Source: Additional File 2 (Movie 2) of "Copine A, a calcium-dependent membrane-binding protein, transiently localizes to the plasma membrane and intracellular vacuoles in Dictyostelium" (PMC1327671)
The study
The authors characterise copine A (CpnA), one of six copines they identify in the amoeba Dictyostelium discoideum. Copines are soluble proteins with two C2 domains, a motif known for calcium-dependent phospholipid binding. To find where CpnA is in the cell, they express it with GFP fused to its N-terminus.

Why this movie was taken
It is part of the live imaging of starved cells, which are known to respond to the signal cAMP with a transient rise in cytosolic calcium. Wildtype-background (NC4A2) cells overexpressing GFP-CpnA were washed into starvation buffer, placed on a glass-bottom dish and filmed after 5.5 h of starvation. Single panel, greyscale: brightness is GFP-CpnA fluorescence. The caption refers to a single cell, presumably the central one; parts of neighbouring cells are also in view. Expression level varies between cells. Laser scanning confocal, 60x water-dipping objective, one image every 2.5 s, 15 frames. No clock or scale bar is visible in the frames supplied.

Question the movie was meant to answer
Where is GFP-CpnA within a living starved cell, and does its distribution change over time?

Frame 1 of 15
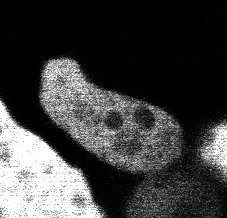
The central cell is a starved Dictyostelium amoeba holding its GFP-CpnA in the cytosol: the signal fills the cell body diffusely, with no brighter rim at the plasma membrane and no labelled organelle outlines. Two round compartments in the broader half exclude the protein and are probably vacuoles, either endosomal or contractile; fainter dim patches could be other organelles, perhaps the nucleus. The narrower end is slightly brighter, as expected where cytoplasm holds fewer organelles, and it may be the leading end, though one frame cannot show direction.

CpnA's two C2 domains suggest how this could change. In many C2 proteins, bound calcium lets the domain dock onto acidic phospholipids, so a soluble protein moves to membranes when cytosolic calcium rises and lets go when it falls. At 5.5 h of starvation, Dictyostelium cells typically signal to each other with cAMP pulses, which transiently raise calcium. The movie asks whether CpnA relocates in a living cell, and to which membrane. Calcium itself is not imaged, so any link to it will be inference.

The neighbours express very different amounts; the brightest is saturated, so a modest membrane enrichment there would be hidden. For now, the central cell looks unrecruited.

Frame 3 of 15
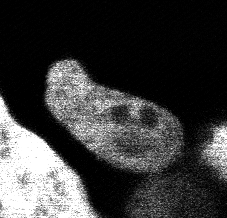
The central cell still keeps its GFP-CpnA in the cytosol over these 5 s: neither the plasma membrane nor the vacuole margins gain a continuous bright outline. The slightly brighter patches between and beside the two vacuoles are more likely cytoplasm squeezed around organelles than recruitment, since they do not follow the vacuole edges. Either calcium has not risen enough to make CpnA's C2 domains dock, or binding is too sparse to stand out against the soluble pool.

The cell itself is active. Its narrow end draws back slowly and steadily, while the broad end barely advances, and both vacuoles shift toward the broad end, probably carried by cytoplasmic flow as the cortex contracts. The narrow end is therefore not extending as a leading front now, which weakens my earlier suggestion, although a front can also pause and retract. The bright neighbour's facing edge pulls away in the opposite direction, so stage drift alone cannot explain the motion.

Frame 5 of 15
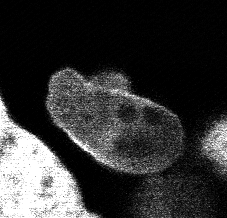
The central cell has abruptly moved much of its GFP-CpnA from the cytosol to the plasma membrane. The protein was still diffuse 2.5 s earlier; now it lines both long flanks, most strongly the one facing the bright neighbour, and only weakly the two ends. The interior dims by roughly a quarter to a third as the rim appears, so existing protein is being captured; synthesis would be far too slow. A rise in cytosolic calcium, letting the C2 domains dock onto acidic lipids, is the likely trigger, though not imaged. The vacuoles gain no clear outline, so the plasma membrane is favoured at this point.

In the same step, the narrow end retracts and a rounded bulge bursts from the adjoining flank, probably a pressure-driven bleb as the cortex contracts. CpnA lies along its base more than its edge, perhaps on the old cortex left behind, since purified CpnA also binds actin filaments when calcium is present (PMC6679068), although a bulge partly out of focus could look similar. The moderately bright neighbour is too blurred and too little in view to show whether it forms a rim, so synchrony between cells stays open.

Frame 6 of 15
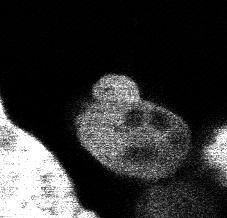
The central cell has released most of its CpnA from the plasma membrane within one 2.5 s interval. The bright line along both flanks is gone, leaving at most a faint trace beside the vacuoles, and the cytosol has brightened again, as expected if the same protein came off and mixed back in. A focus shift could blur a rim, but would not easily explain its loss on both flanks along with a brighter interior. Binding this brief and reversible fits C2 domains letting go as calcium falls, probably through pumping into stores or out of the cell, though calcium remains unseen.

The narrow end has collapsed into the body, leaving only a faint out-of-focus remnant, while the bulge is rounder and filled with CpnA-rich, largely organelle-free cytoplasm. Contraction probably drove cytosol into it. The bright line across its base has vanished too, so that line was probably bound CpnA, now released, although dismantling of old cortex is also possible.

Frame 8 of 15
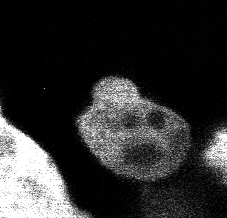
The central cell keeps its CpnA in the cytosol for these 5 s. No rim re-forms on either flank or around the bulge, and the vacuoles stay unlined, so the protein released from the plasma membrane has not moved visibly to another membrane. If calcium drove the recruitment, it has probably stayed below the level needed for docking; a single pulse and a pause between pulses look the same so far.

The bulge has stopped expanding and keeps its size, still filled with CpnA-rich cytoplasm. In other Dictyostelium blebs, actin rapidly rebuilds a cortex under the bare membrane and halts growth, which probably applies here, though actin is unlabelled. The last blurred remnant of the narrow end has gone, leaving a small corner beside the bulge.

A broad dim region on the flank opposite the bulge becomes larger and clearer. Because it excludes CpnA only partly, it may be the nucleus or a vacuole moving into the focal plane; vacuole filling is possible but unproven.

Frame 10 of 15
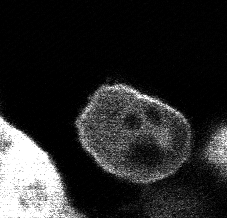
The central cell recruits CpnA to its membranes a second time, 10 s after the first rim, so the quiet spell was a pause between events. Within 2.5 s the protein lines both flanks and the bulge while the cytosol beneath dims; 2.5 s later the rim persists and is more even around the broad end. This outlasts the first recruitment in the sampled frames. Repeated calcium rises could drive it, but 10 s is much shorter than the minutes usually separating cAMP pulses, so a separate external pulse for each event is unlikely.

As the rim forms, CpnA also gathers among the vacuoles. This central patch becomes about 40% brighter than the same region was 2.5 s before, so it cannot be cytosol not yet drained; it borders both small vacuoles and nearly encircles one. Brief docking on internal membranes is likely, perhaps contractile vacuole or endolysosomal, since fixed cells carry CpnA on both (PMC6048903). The patch has largely gone 2.5 s later while the plasma membrane rim persists, so the internal membranes release first.

The labelled bulge flattens into the cell body, mostly after the rim appears, probably as a rebuilt cortex contracts.

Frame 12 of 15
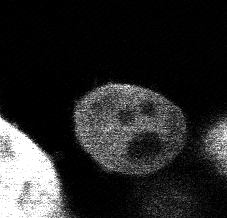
The central cell releases most of its CpnA from the plasma membrane for the second time. Much of the rim is lost within 2.5 s, leaving a faint trace on both flanks that is clearest where the bulge was absorbed; 2.5 s later a weak trace lingers mainly over that same stretch. The cytosol brightens again, but only partly, to roughly 70-90% of its level before this event. Some CpnA may still be bound, including on membrane above and below the focal plane, although bleaching or a focus change could contribute. Release around the whole cell points to a shared trigger ending, probably cytosolic calcium falling, rather than local membrane loss. This second cycle also shows that the first release left CpnA able to bind again.

The bulge is now fully absorbed and the cell is smoothly rounded, probably by cortical contraction. Thin processes appear briefly beside the former bulge, perhaps filopodia or retraction fibres, then largely leave view.

The large dim compartment looks sharper, partly because the surrounding cytosol has refilled with CpnA. Neither it nor the smaller vacuoles have an outline now. Its identity, vacuole or nucleus, stays unresolved.

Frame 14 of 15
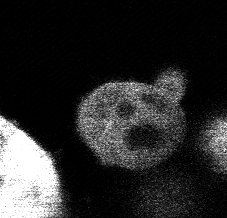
The central cell pushes out a second bulge while its CpnA stays mostly in the cytosol. The bulge appears within 2.5 s on the flank facing away from the bright neighbour, already filled with cytoplasm about as rich in CpnA as the cell body, and then lengthens and broadens more slowly. Such a sudden, rounded start fits a pressure-driven bleb where membrane detaches from weakened cortex, followed by slower filling; actin-driven extension is less likely, though actin is unseen.

No new CpnA rim forms around the cell or bulge, and the faint trace left from the second event fades, so bulging can occur without fresh recruitment at that moment. This weakens the link suggested by the first bulge, although an earlier calcium rise could still have boosted contraction. A dim band, not a bright line, lies at the base; it may be the nearby small vacuole drawn there and deformed. The earlier bright line was therefore not a general feature of bulge bases, favouring transient CpnA binding.

A third recruitment has not appeared 12.5 s after the second began, so the events do not keep a strict 10 s rhythm.

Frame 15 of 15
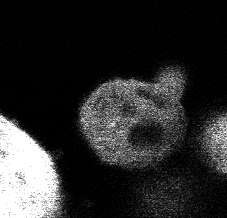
The central cell ends the movie with its CpnA still in the cytosol: the edge of the body shows only faint, patchy brightness within the noise, the bulge has no rim, and the compartments are unlined. No third recruitment has come within 15 s of the second one's start. Calcium, if it is the trigger, has probably stayed below the docking level, though brief events between frames could be missed.

The second bulge has largely stopped growing and keeps about the same width, though its edge is blurred, perhaps as cortex rebuilds beneath it. The dim band at its base now looks longer and more oblique, consistent with a soft compartment being deformed there. One small vacuole fades, either shrinking or leaving focus; emptying cannot be established.

Overall, CpnA in this living cell is mainly cytosolic but twice bound the plasma membrane, and in the second event probably internal membranes too, before mostly returning to the cytosol within seconds. That favours reversible, calcium-dependent docking, while leaving both calcium's role and the trigger untested here.

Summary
GFP-CpnA in the central starved cell behaves as a soluble protein that can dock briefly onto membranes. It fills the cytosol at 0–7.5 s and is excluded from vacuole-like compartments. By 10 s it lines both flanks while the cytosol dims, so existing protein has moved. By 12.5 s most has returned to the cytosol. At 20 s it lines the plasma membrane again and also gathers in a bright patch around the small vacuoles. That patch has largely gone by 22.5 s while the rim persists; most of the rim is lost by 25 s, and only a faint trace over the former bulge remains at 27.5 s. The cytosol refills only partly after this second event. No further recruitment follows by 35 s. C2 domains docking as cytosolic calcium rises, and letting go as it falls, would explain these cycles, but calcium was not imaged.

The cell also changes shape. Its narrow end retracts and a probable bleb emerges at 10 s, fills with CpnA-rich cytoplasm, stops growing by about 17.5 s and is absorbed by 27.5 s, leaving the cell rounded. A second bulge appears by 30 s without a visible CpnA rim and persists to the end.

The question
GFP-CpnA is mainly cytosolic in this cell, and its distribution does change: twice within 35 s it concentrates at the plasma membrane and mostly returns. The movie answers this clearly for the central cell. Frames 1–4 show the cytosolic state, frame 5 the first recruitment, frames 6–8 release and pause, frames 9–10 the second recruitment, frames 11–12 its release, and frames 13–15 no further recruitment. Binding to internal membranes is also likely in frame 9, where the patch beside the vacuoles becomes brighter than the cytosol there had been; a companion movie shows a clear vacuole ring forming together with the rim. Which organelles are involved is not shown. The movie does not show whether calcium or cAMP causes the changes, or how common they are among cells. GFP alone stays diffuse in the study's control movie, filmed in water, so the tag itself is an unlikely cause. In other work, added cAMP does send GFP-CpnA to the plasma membrane and back (PMC6048903).

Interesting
1. Recruitment may be triggered within individual cells. The events start only 10 s apart, much closer than typical cAMP pulses. This movie cannot test synchrony, because one neighbour is saturated and the others are blurred. In companion movies, cells in one aggregate recruit CpnA at different times and a single cell does so repeatedly, which supports the idea. Confidence is moderate; wider fields with a calcium reporter, with and without added cAMP, would test it.

2. Bulging and recruitment are separable. The first bulge coincides with a rim, while the second lacks one. Calcium might promote contraction without being needed for each bleb; under mechanical load, the switch to blebbing does require extracellular calcium (PMC7007555). Confidence is low with two bulges; imaging CpnA, F-actin and calcium together, with and without myosin II inhibition, would test this.

3. The two recruitments differ. The first is strongest on the flank facing the bright neighbour and shows no internal patch; the second becomes more even and includes one that fades before the rim. A larger or deeper calcium rise, or differences in lipid content between membranes, could explain this, but so could membrane tilt or focus. Confidence is low; fast volumetric imaging with a uniform membrane marker, a contractile vacuole marker and an acidic-lipid reporter would help.

